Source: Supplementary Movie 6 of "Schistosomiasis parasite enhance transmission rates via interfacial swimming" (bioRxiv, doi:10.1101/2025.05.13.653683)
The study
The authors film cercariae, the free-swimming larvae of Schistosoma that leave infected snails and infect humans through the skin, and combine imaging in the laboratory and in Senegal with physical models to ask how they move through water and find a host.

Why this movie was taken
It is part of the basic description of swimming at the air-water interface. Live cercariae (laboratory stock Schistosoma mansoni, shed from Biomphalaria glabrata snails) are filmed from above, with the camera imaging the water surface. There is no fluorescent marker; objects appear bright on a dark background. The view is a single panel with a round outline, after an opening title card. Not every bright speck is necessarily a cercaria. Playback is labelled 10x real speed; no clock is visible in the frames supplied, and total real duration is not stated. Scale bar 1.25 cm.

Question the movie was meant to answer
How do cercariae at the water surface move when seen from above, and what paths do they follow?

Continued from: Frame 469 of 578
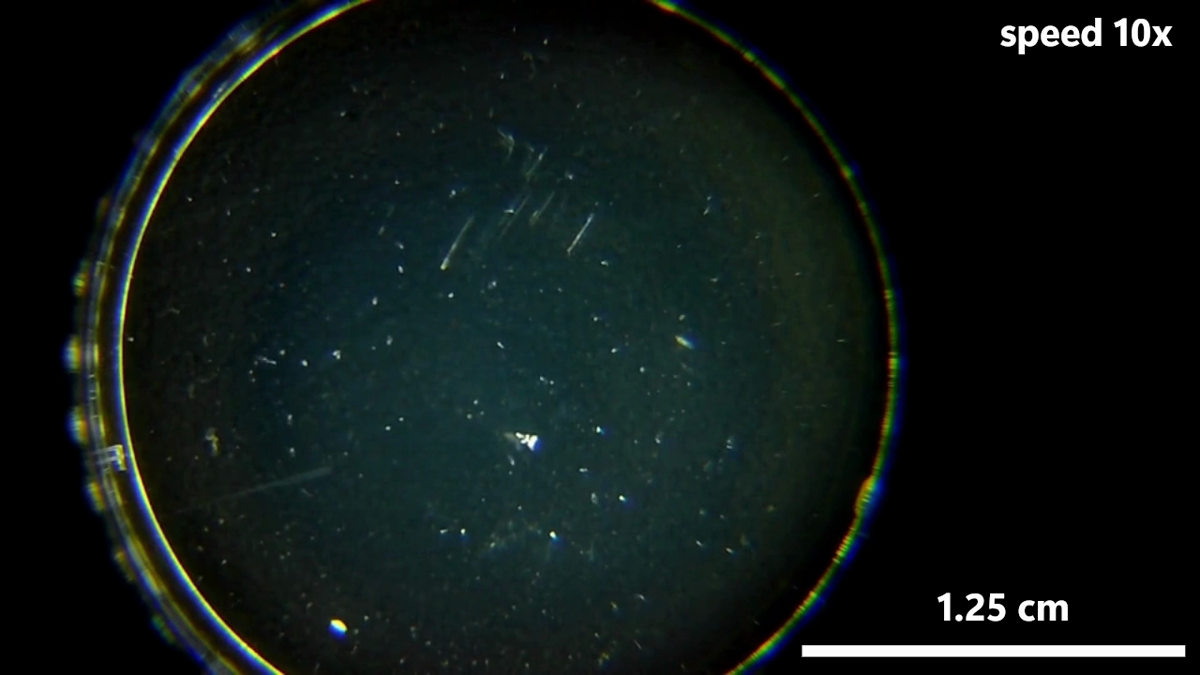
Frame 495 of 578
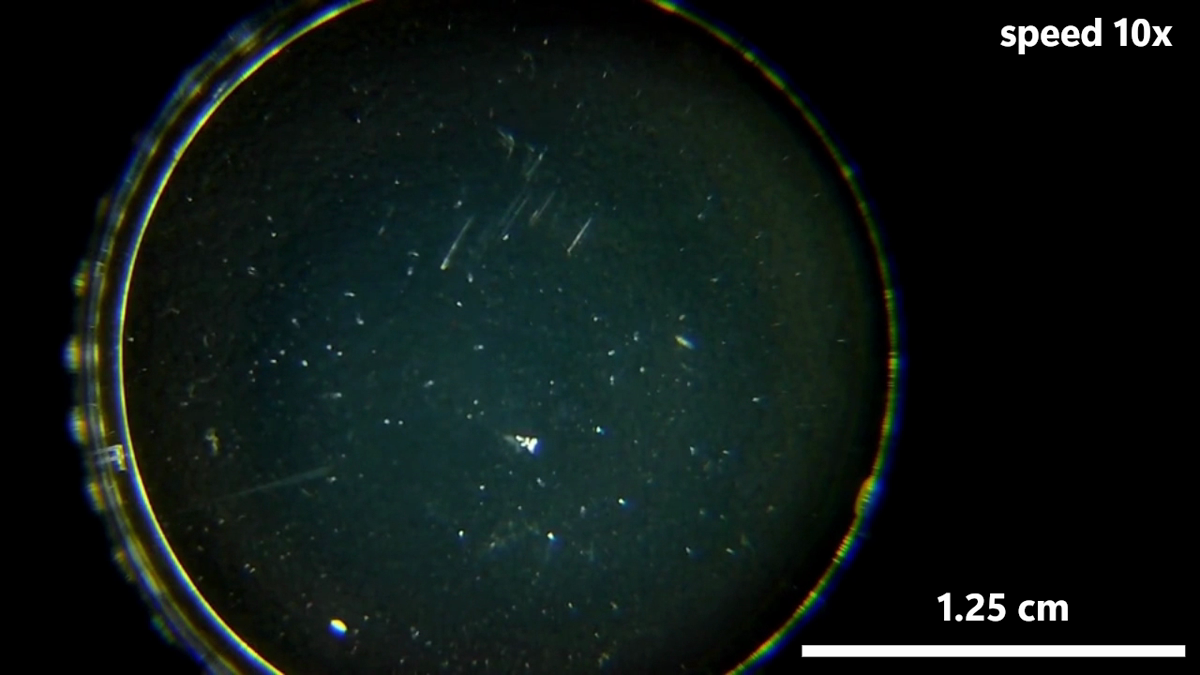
Circling is the commonest sustained behaviour over this roughly 9 s interval (if playback is near 30 frames per second): at least five cercariae close full circles of about 0.4-0.8 mm radius, three clockwise and two anticlockwise. One of these, a few millimetres from the clump, rests first and then goes round anticlockwise one and a half times. Another larva instead runs about 8 mm on a broad bend from the streaks, so strong turning is not obligatory. The mix of senses among neighbours favours an asymmetry within each larva over a common current.

Just above the central clump, one larva stays nearly still for about two-thirds of the interval, then travels about 2.5 mm on an almost straight course toward the left wall, at close to 1 mm/s. Tail beating probably resumed within this larva, since several bodies farther along stay fixed.

Left of the streaks, a slower swimmer (about 0.6 mm/s) passes a resting body without visibly displacing it and reaches a second; the group then rearranges and disperses. Contact or disturbed water might have roused the resting larvae, but spontaneous restarts could coincide. Nearer the left wall, a close pair opens to about 0.4 mm and then rests without closing again, so capillary attraction seems too weak here to gather larvae into a raft.

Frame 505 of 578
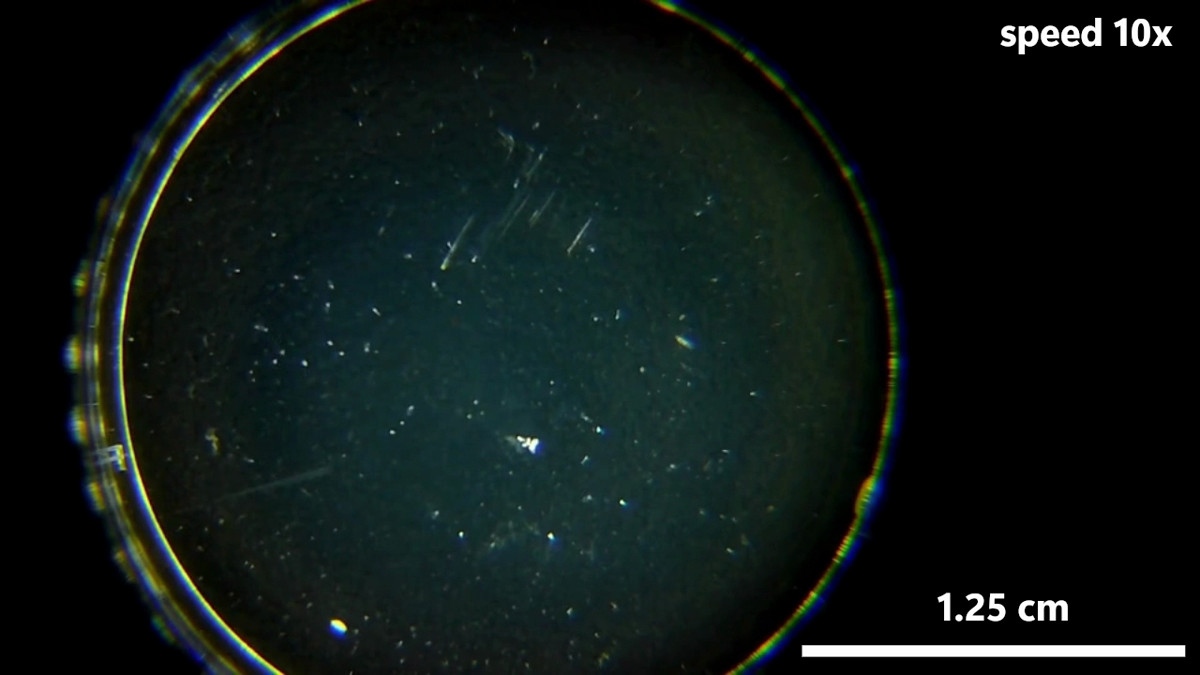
Cercariae steer with individual bias, and two neighbouring larvae now turn in opposite senses. In the gap between the streaks and the central clump, one larva first heads toward the near wall, then bends through most of a right angle away from the streaks. It covers about 3.6 mm in some 3.3 s (near 1.1 mm/s, if playback is near 30 frames per second). A second sets off on a similar heading but curves toward the streaks, covering about 2.8 mm. The first crosses the second's earlier track without following it, and specks close to both paths stay fixed. This supports self-generated turning, probably from unequal tail beating or bent posture, over a shared current.

The first larva ends about 0.4–0.5 mm from a close pair. One member of that pair shifted slightly well before it arrived, so contact did not cause that movement.

Farther toward the wall, another larva moves about 0.5 mm, then holds its position and orientation, as expected when effective beating stops and drag dominates.

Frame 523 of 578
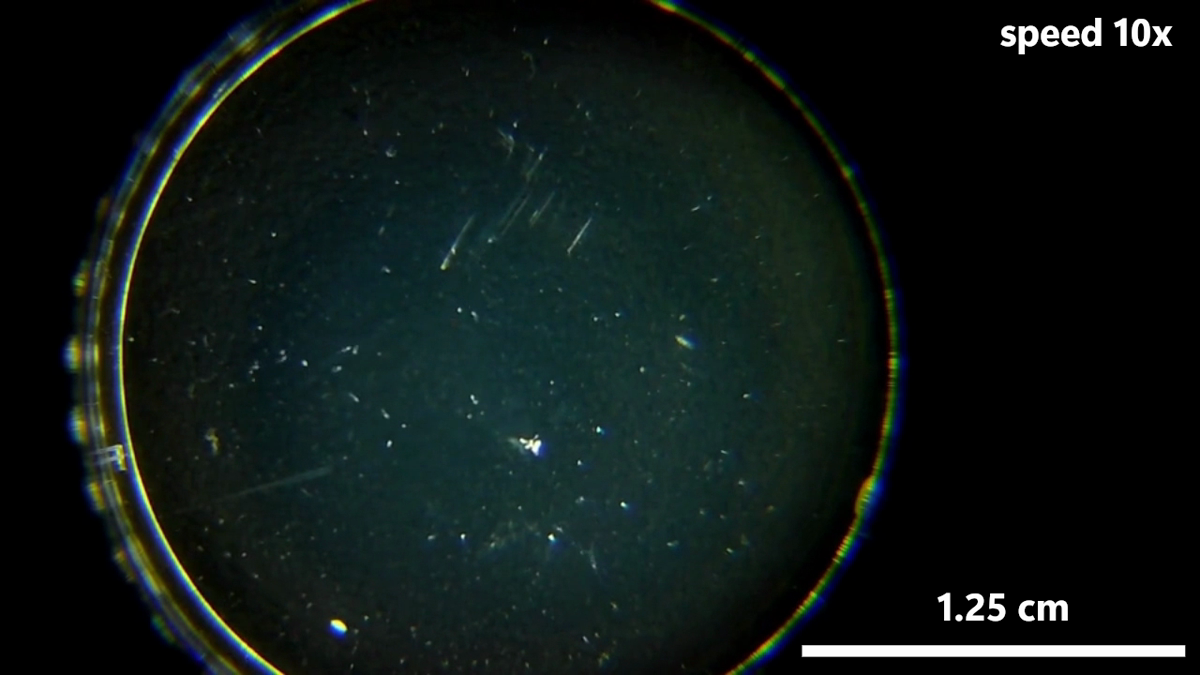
Some cercariae now sustain propulsion for most or all of this roughly 6 s interval (if playback is near 30 frames per second). One larva curves around the lower side of the streaks, covering nearly 6 mm at about 1 mm/s and turning through well over a right angle. On the way it passes close to a larva that had been resting by the streaks; that one, already moving, makes a nearly closed clockwise loop of about 0.5 mm radius in the same water. The two meet twice within about half a millimetre and keep their own curvature, so any asymmetry in beat or posture differs in strength between individuals and a shared eddy cannot account for both.

A second runner travels about 4 mm from below the streaks toward the central clump, then nearly stops beside small fixed specks. A third travels about 5 mm in the opposite direction, on a gently bent course away from the clump. Opposed tracks past stationary bodies again favour self-propulsion over a current.

The curving larva ends about 0.4 mm from a resting body, but whether it will stop there or pass is not yet visible. Nearer the left wall, larvae mix too closely to keep all their identities.

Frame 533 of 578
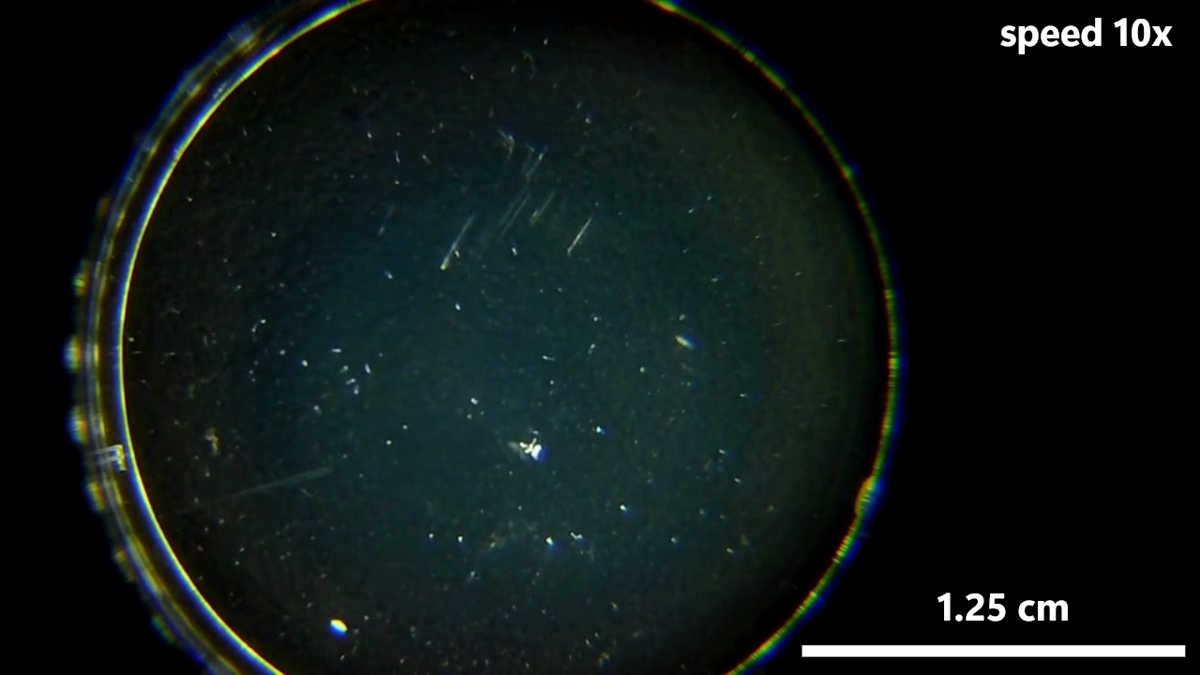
Cercariae can turn tightly enough to loop almost in place, and two now do so in opposite senses. Just below the streaks, one larva traces a nearly complete anticlockwise circle of about 0.25-0.3 mm radius, ending roughly 0.2 mm from its start after 3.3 s (if playback is near 30 frames per second). It averages about 0.4-0.5 mm/s, slower than most runs. Toward the left wall another closes a clockwise circle of about 0.6 mm radius around a resting body, also ending about 0.2 mm from its start, but at a full 1 mm/s. A strong, persistent beat asymmetry or bent posture would curve paths this way, exploring little new water; only the tightest loop is clearly slow.

The larva left about 0.4 mm from a resting body, the earlier long-distance swimmer, does not settle. It moves on about 2.9 mm along an arc that straightens, while that body stays fixed, so turning can weaken within a bout.

Nearer the wall, two larvae converge from different directions, form a brief V and separate within about a second. Their approaches are under way well before contact, so chance crossing suffices, although short-range attraction could help. Near the clump, a resting larva starts late and swims about 1.7 mm to its edge.

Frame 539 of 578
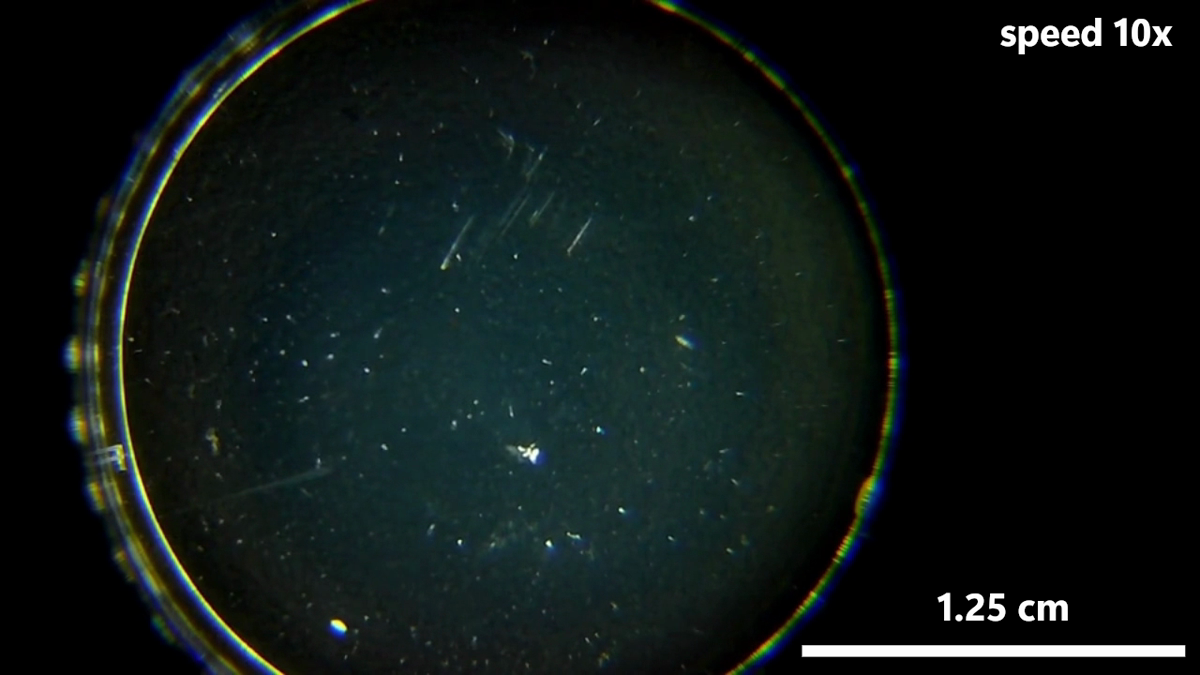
A loose group of cercariae between the central clump and the left wall disperses by individual swimming, with little sign of capillary attraction holding it together. Over about 2 s (if playback is near 30 frames per second), several larvae leave in different directions, each covering roughly 1.6-1.8 mm at about 0.8-1 mm/s. One passes very close to a resting body without visibly moving it and continues toward the streaks. The larva that had just closed a clockwise circle keeps turning the same way through a further U of about 0.6 mm radius around the same resting body, so its turn is probably driven by its own beat or posture, though wake or surface effects from that body cannot be excluded.

Beside the clump, a larva, probably the one that had just reached its edge, moves away about 1 mm, then stops and holds position. The clump therefore did not trap it. Nearby, another larva leaves the small speck it had stopped beside; that speck stays exactly in place and could be debris, so this separation says little about attraction between larvae.

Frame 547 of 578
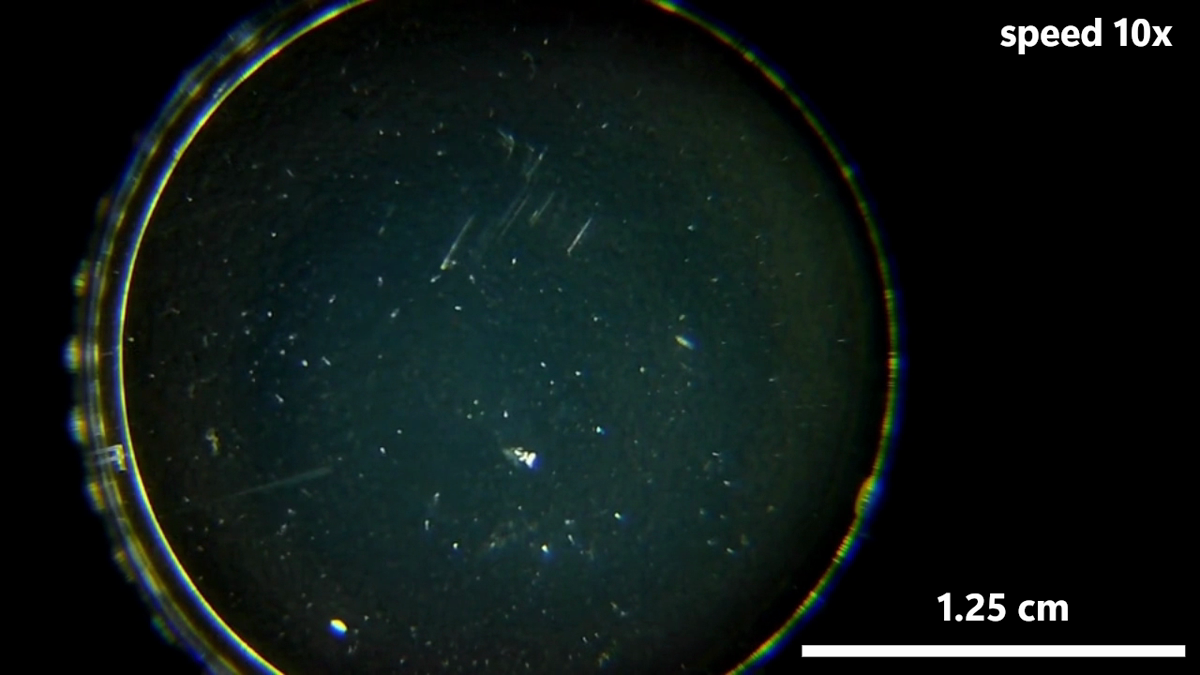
Swimming still dominates cercarial movement, but a slow drift now shows beneath it. Over about 2.7 s (if playback is near 30 frames per second), one larva leaves the specks above the central clump and runs almost straight for about 2.4 mm toward the near wall, close to 0.9 mm/s. Left of the clump, two others travel 2-2.5 mm toward the streaks, the second retracing part of the first's track more than a second later. Following a wake or trail is possible, but similar headings could coincide by chance.

Beside this route, another larva turns through more than half a tight loop of roughly 0.25 mm radius at about 0.5 mm/s, again pairing strong curvature with slow progress, as a very asymmetric beat or bent posture would.

The clump and several non-swimming bodies around it shift together by only 0.1-0.2 mm, while the streaks stay fixed. This qualifies earlier notes: a weak local surface flow probably exists, but it is about ten times too slow to explain the runs.

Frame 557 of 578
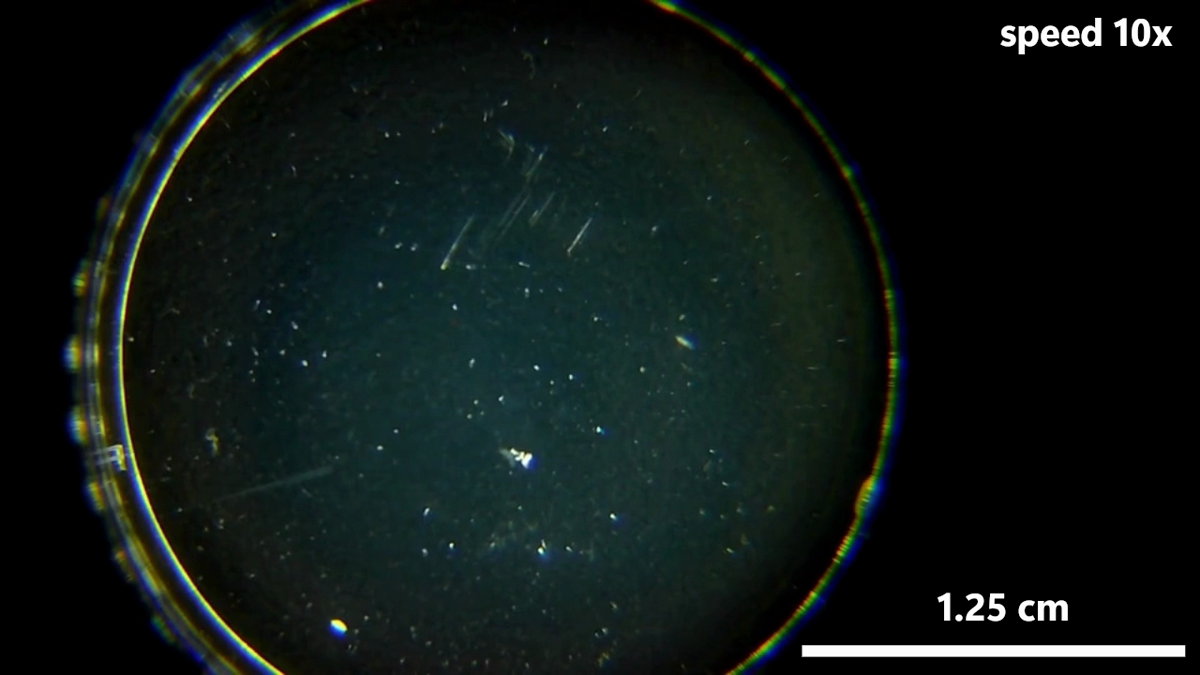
Cercariae make several independent runs at once, while the weak surface drift continues beneath them. Over about 3.3 s (if playback is near 30 frames per second), one larva passes the streaks' clump-facing end on an arc that straightens, covering about 3 mm at 0.9 mm/s. Another swims roughly 2.8 mm in an almost straight line from the streaks toward the clump. A third follows a bending path of similar length toward the far wall and ends about 0.5 mm from another swimmer; tracks mix there, so the partner's origin is uncertain.

Ahead of the first larva, a body that was still for the first half moves off about 1 mm before the swimmer arrives. Contact therefore did not start it; disturbed water might have, but a spontaneous restart of tail beating is equally possible. Near the clump, a larva halts after about 0.5 mm.

Non-swimming bodies again shift only about 0.1 mm, far too little to explain these runs.

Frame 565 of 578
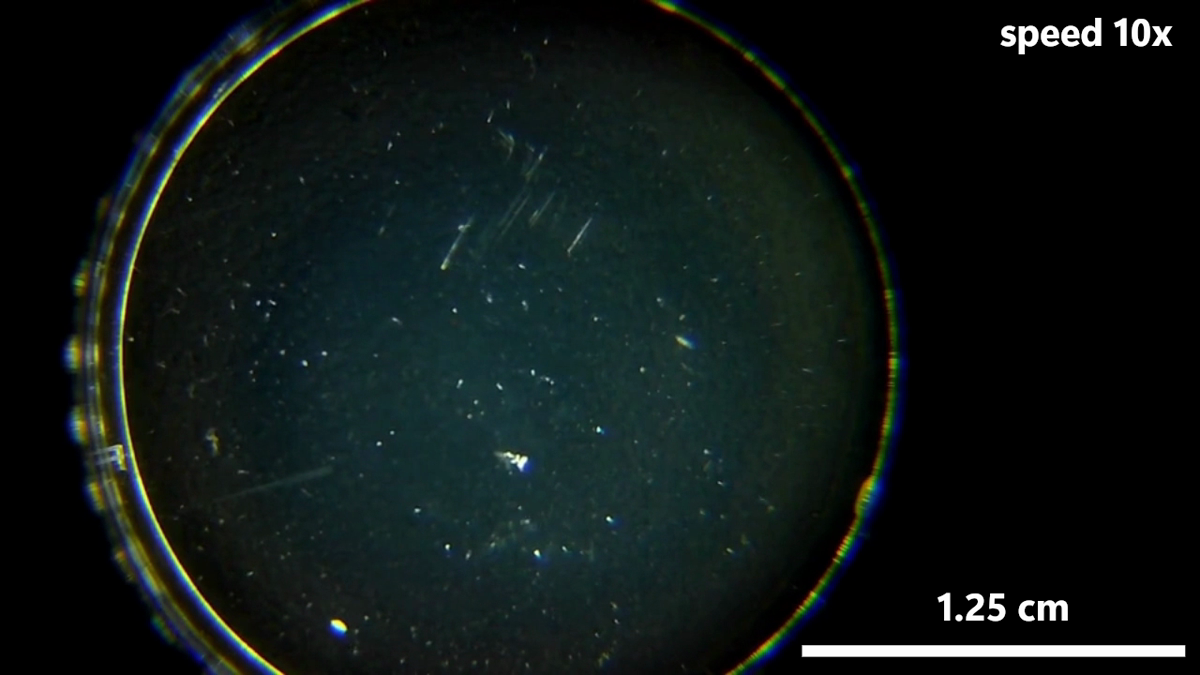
Cercariae again show run, turn, stop and restart side by side, and here two of them seem to travel as a pair. Left of the streaks, a trailing larva closes a gap of about 0.5 mm on another that is also moving. They merge into a V and advance together onto the nearest streak, covering nearly 2 mm in about 2.7 s (if playback is near 30 frames per second). Hydrodynamic or capillary attraction might couple them, but matching courses could suffice.

Below the streaks, another larva bends through roughly a right angle over about 2.4 mm, passing a body that stays fixed, so its turn is probably self-generated. Above the clump, one swimmer stops within the first second and holds position, while a nearby body, still until midway, then shifts about 0.4 mm; tail beating probably stops and starts independently in each. Nearer the wall, a third swims about 1 mm and halts beside resting bodies.

The clump and its neighbours drift only 0.1-0.3 mm.

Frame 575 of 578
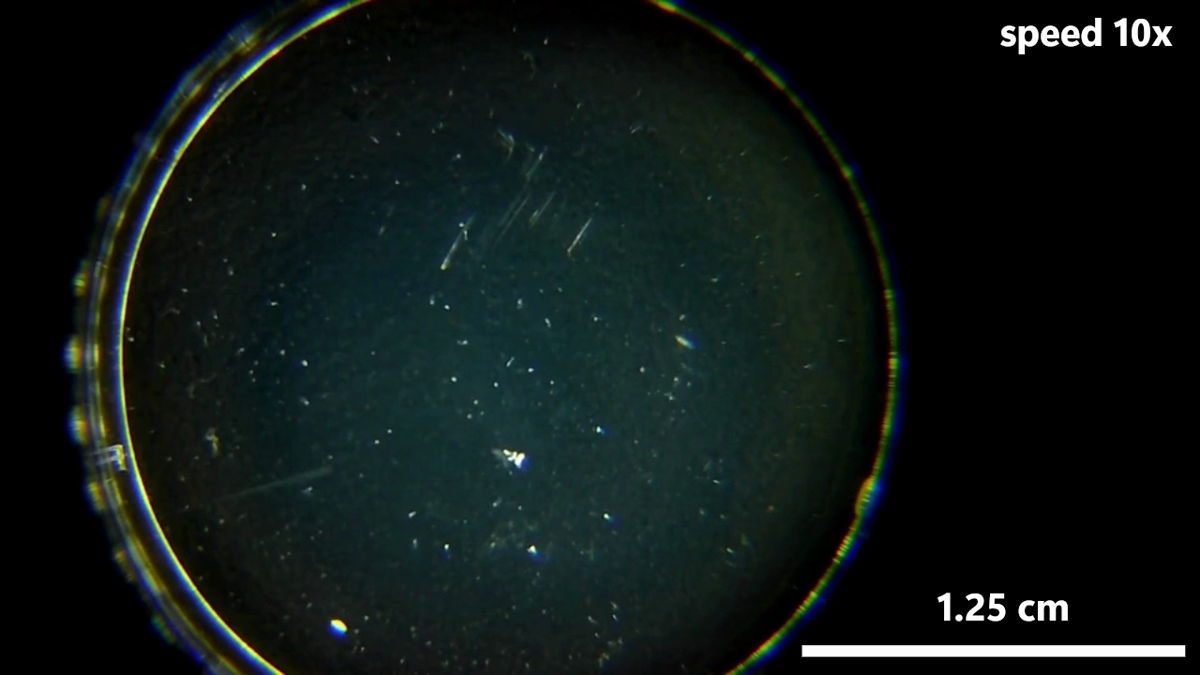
Cercariae close the sequence with the same behaviours seen throughout, self-powered arcs beside resting neighbours. Left of the clump, one larva bends anticlockwise through a smooth U of roughly 0.8 mm radius around a body that is not swimming, covering about 2.7 mm in 3.3 s (near 0.8 mm/s, if playback is near 30 frames per second). Others turn clockwise through similar arcs within a few millimetres. Steady curvature again suggests a sustained beat or postural asymmetry, though an influence of the nearby body cannot be excluded.

Closer to the streaks, another larva curves more slowly, near 0.5 mm/s. Toward the near wall, a third passes about 0.5 mm from a resting body and turns away without displacing it. In a close pair toward the left wall, one body leaves late while the other stays.

The clump drifts only 0.1-0.2 mm. From above, then, larvae follow arcs that often close into repeated circles of either sense, along with straighter runs, broken by rests, with transient associations and no lasting raft; how the tail produces each turn remains unresolved.

